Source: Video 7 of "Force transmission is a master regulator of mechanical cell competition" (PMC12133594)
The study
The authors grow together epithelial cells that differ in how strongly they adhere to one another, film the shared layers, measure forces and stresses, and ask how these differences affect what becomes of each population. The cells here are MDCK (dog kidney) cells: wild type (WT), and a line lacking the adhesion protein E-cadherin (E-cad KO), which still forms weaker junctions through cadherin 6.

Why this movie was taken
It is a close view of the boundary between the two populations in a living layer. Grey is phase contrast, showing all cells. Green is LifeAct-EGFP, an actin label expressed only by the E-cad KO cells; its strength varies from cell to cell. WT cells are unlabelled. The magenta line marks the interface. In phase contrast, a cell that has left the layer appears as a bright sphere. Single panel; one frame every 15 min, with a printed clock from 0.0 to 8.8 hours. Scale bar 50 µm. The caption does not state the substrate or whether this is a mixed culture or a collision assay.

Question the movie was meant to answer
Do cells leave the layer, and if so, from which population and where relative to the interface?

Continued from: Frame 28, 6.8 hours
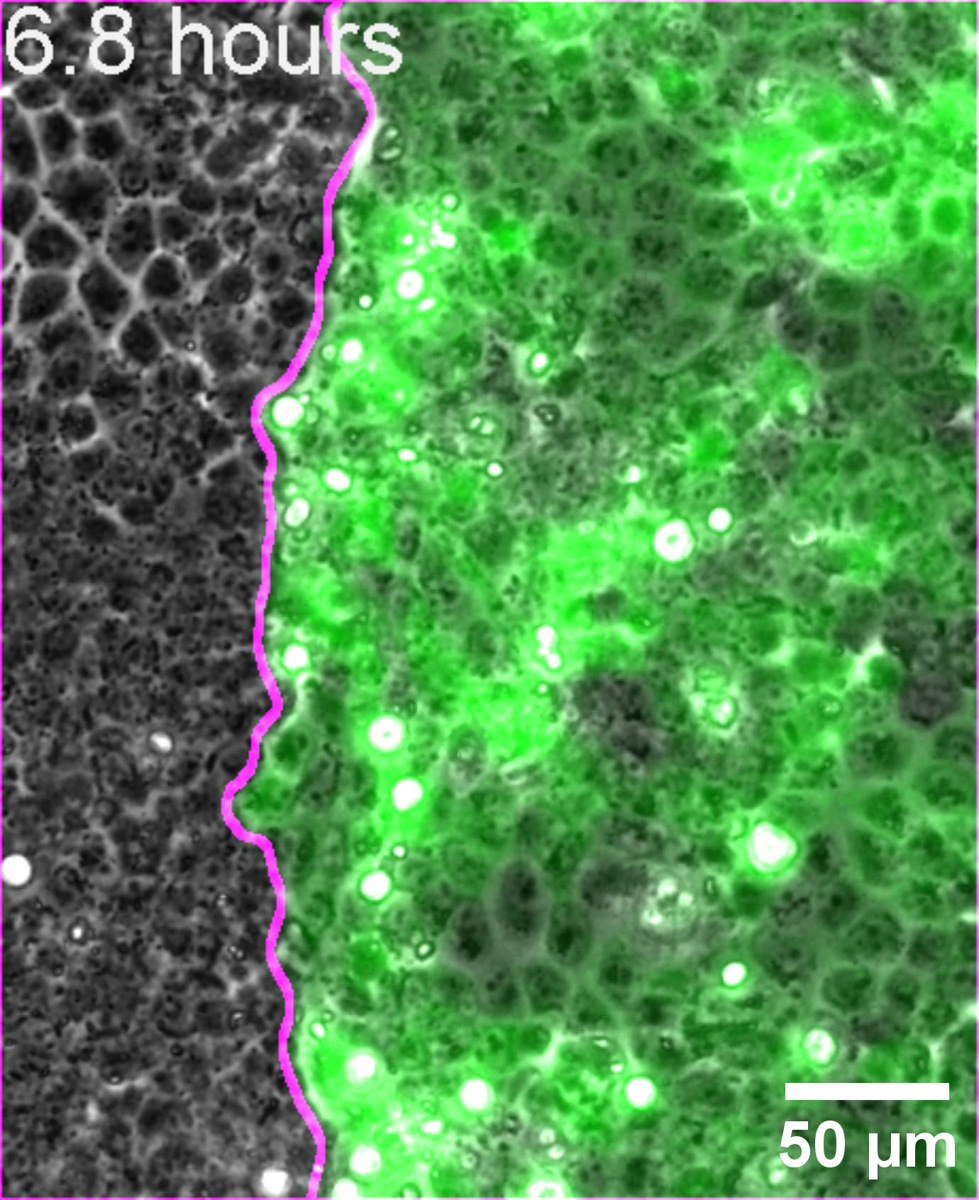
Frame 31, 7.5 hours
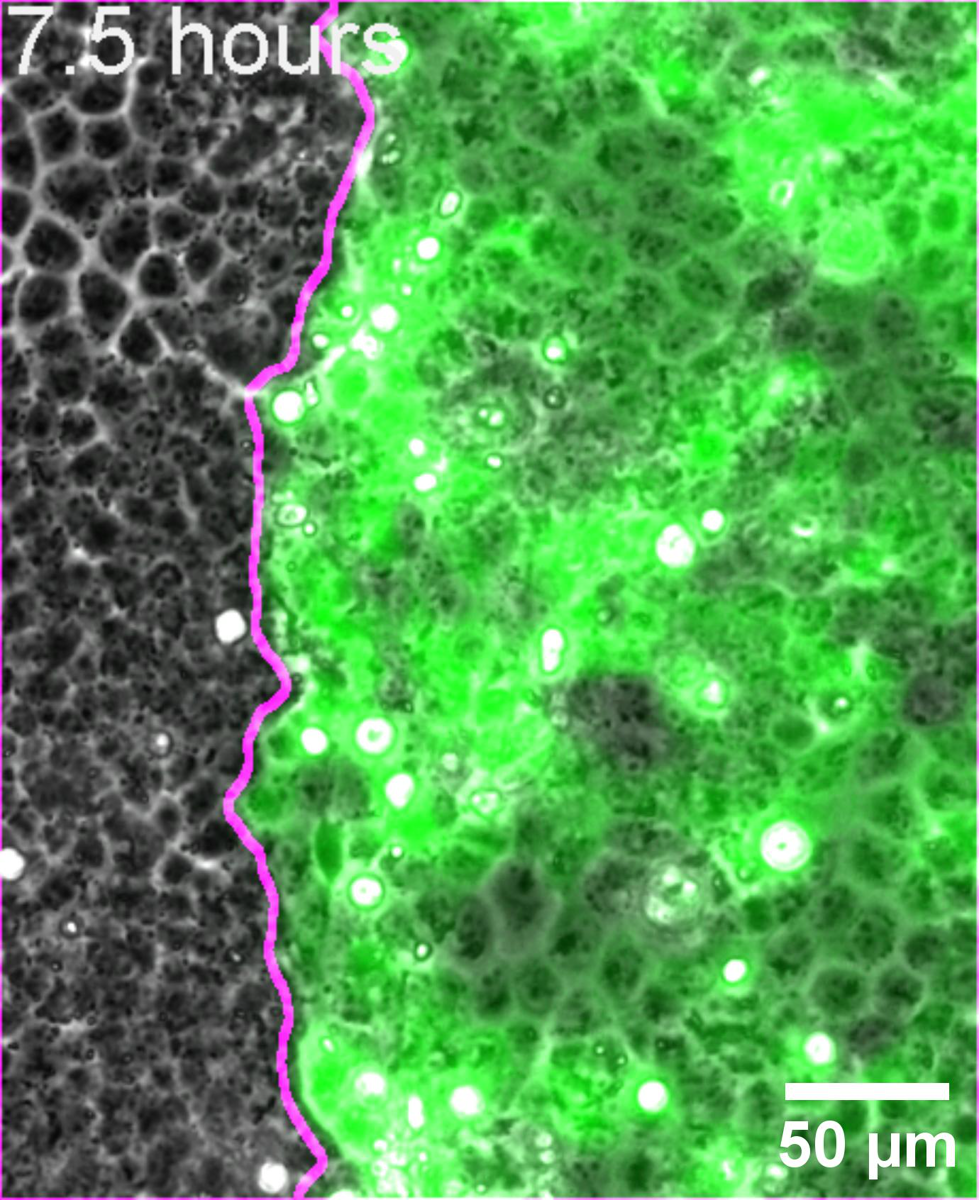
The WT layer may now be losing another cell right at the boundary, with its clearest onset so far. About 8 µm on the WT side, an unlabelled, elongated, refractile outline appears by 7.2 hours and becomes a compact bright body by 7.5. It arises within a frame or two with no obvious body approaching, so extrusion is likely, though mitotic rounding or a body settling there remains possible.

KO loss continues partly as cells already leaving the layer round up or break down. The large body near 155 µm becomes a smooth sphere, and the two lobes near 85 µm merge. About 75 µm in, bright streaks become granular, then leave a small outlined body, suggesting one more KO cell breaking up. About 130 µm in, a previously unremarkable spot becomes LifeAct-bright and granular at 7.5 hours, perhaps another cell beginning to fragment.

Two bodies near the front drift roughly 25 µm, so a body's present position need not mark where its cell left. The front moves only about 4 µm, slightly toward WT along its middle.

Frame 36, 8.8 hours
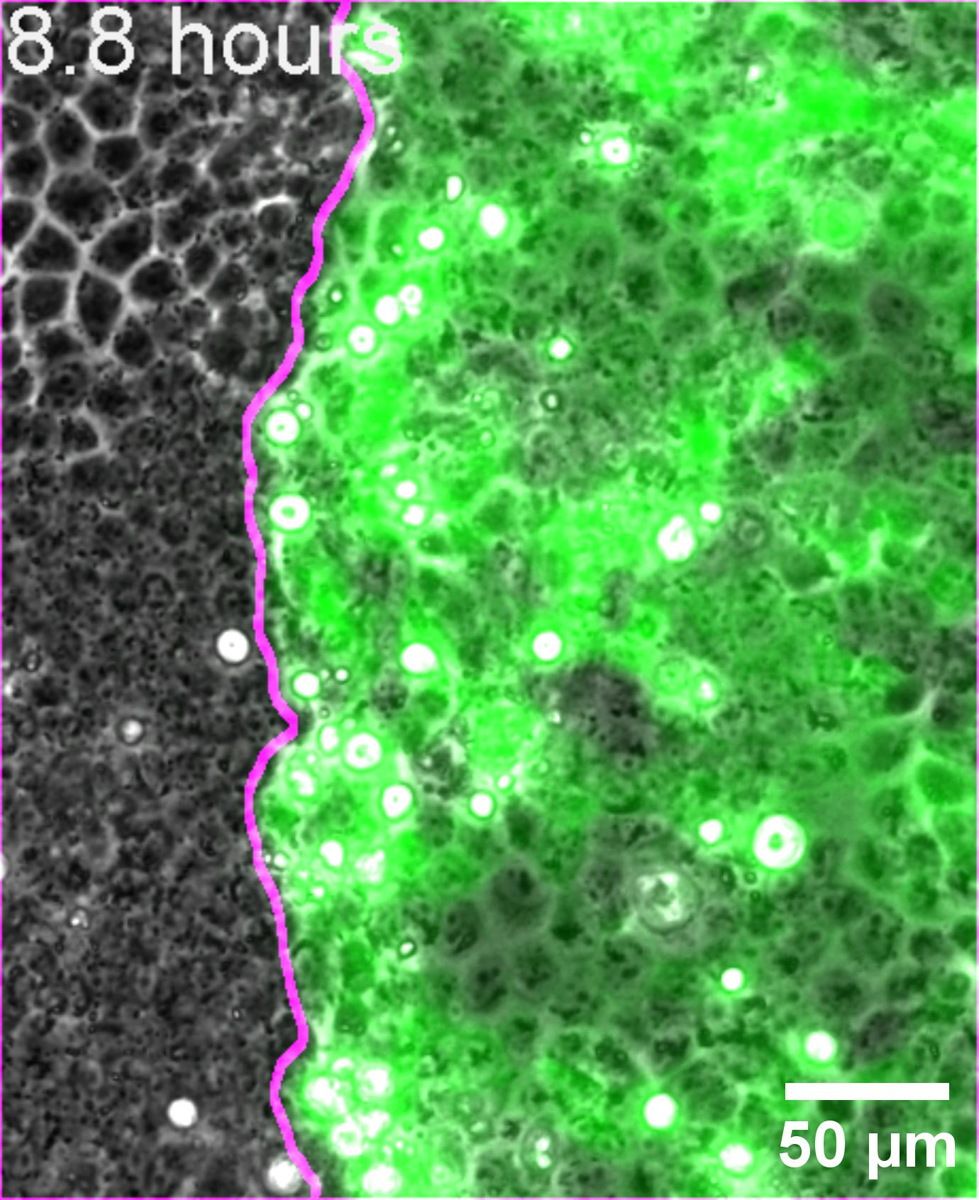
The KO layer enters a burst of cell loss at its edge. Beside the front, one LifeAct-rich cell still looks smooth at 8.5 hours but is a lobed cluster about 15 µm inside KO territory by 8.8; a second, smooth at 7.5, is in pieces by 7.8; a third, further along, breaks into lobes between 8.2 and 8.5. Such abrupt breakup suggests apoptosis. About 45 µm in, an elongated LifeAct-rich cell contracts into a bright body by 8.5 and rounds by 8.8, while a cell about 80 µm in blebs and then condenses.

The WT body at the boundary rounds up and stays undivided for over an hour, supporting extrusion. About 30 µm into WT, an unlabelled, elongated, refractile body appears abruptly by 8.2 hours and becomes a sphere by 8.5, so WT loss is real but much rarer.

The front shifts only about 5 µm, both ways. Over 8.8 hours KO cells are expelled preferentially, often within tens of micrometres of WT, without clear loss of ground: the front's mean position ends within 1 µm of where it began. Divisions and spreading of survivors probably compensate. Weak adhesion may favour expulsion under load, but these images do not measure stress.

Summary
Epithelial cells share tension through junctions linked to actomyosin, and a layer stays sealed only if neighbours close the space left by each departing cell. Here WT cells, joined by E-cadherin, face KO cells held by weaker cadherin 6 junctions. At 0.0 hours both sheets are confluent and only a few bright bodies lie on KO territory, none within 50 µm of the front. By 1.0–1.2 hours a KO cell near the front condenses into a sphere, and by 3.5 hours a chain of bodies lines the KO edge. Deeper cells also leave: one about 115 µm in turns refractile at 3.5 hours and is a smooth sphere by 5.0, and LifeAct-rich cells radiate from a point about 155 µm in at 4.5 hours, where a large body emerges by 5.2. Several cells fragment or bleb at 6.5–8.8 hours, suggesting apoptosis, and clusters crowd the KO edge by 8.8. WT contributes a few bodies. No lasting gap opens and the front only wavers, its mean position ending within 1 µm of its start, so surviving KO cells, some of which appear to divide, keep the area covered.

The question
The movie answers clearly that cells leave, and that most come from the KO population. Bodies on KO territory rise from a handful at 0.0 hours to several dozen, including fragments, at 8.8; WT territory shows only a few, including two beside the interface, from about 5.8 and 7.5 hours. Loss is biased toward the interface: about half of the compact bodies newly appearing on KO territory do so within 50 µm of the front, a band holding about a quarter of the KO area in view, but loss extends beyond 150 µm. The location answer is still partial: bodies drift, some vanish, one cell may break into several, KO tissue is seen only to about 210 µm, and no KO-only layer is shown. The cause, whether stress or apoptosis, is not shown. The film may also be too short to see territory lost: in the paper's mixed culture (Supplementary Video 3), KO cover holds near two-fifths of the field for about 12 hours, then falls to below a third by 24, although the clocks may not match.

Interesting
1. KO tissue flows toward the edge early, before the late burst of loss. A group of LifeAct-dim cells and a neighbouring vesicular structure move about 20–28 µm toward the front, mostly by 4.2 hours for the vesicular structure, while the front there shifts about 8 µm the other way. Average KO drift is smaller, about 5–8 µm, and nearly stops after the first few hours; WT moves only about 2 µm. Early flow could crowd the edge and prime later loss; edge loss acting as a sink fits less well, since flow does not rise with it. Moderate confidence in the flow, low in the cause. Test by blocking extrusion, or by blocking flow, and mapping both.

2. Late losses cluster in space, with groups at two stretches of the front at 8.8 hours. One loss may overload or signal to its neighbours, or debris may gather there. Low to moderate confidence. Test with single-cell tracking, a caspase reporter and laser ablation of one edge cell.

3. KO cells may leave more often from LifeAct-rich places. At 26 of 37 sites where a body newly appeared, LifeAct half an hour earlier was above the median for tissue at that depth, but one clear near-front case carried little. High actin may accompany contraction, strong LifeAct expression may weaken cells, or some bodies may have drifted in. Low confidence. Test with KO cells carrying a nuclear label instead, and by following expression before loss.

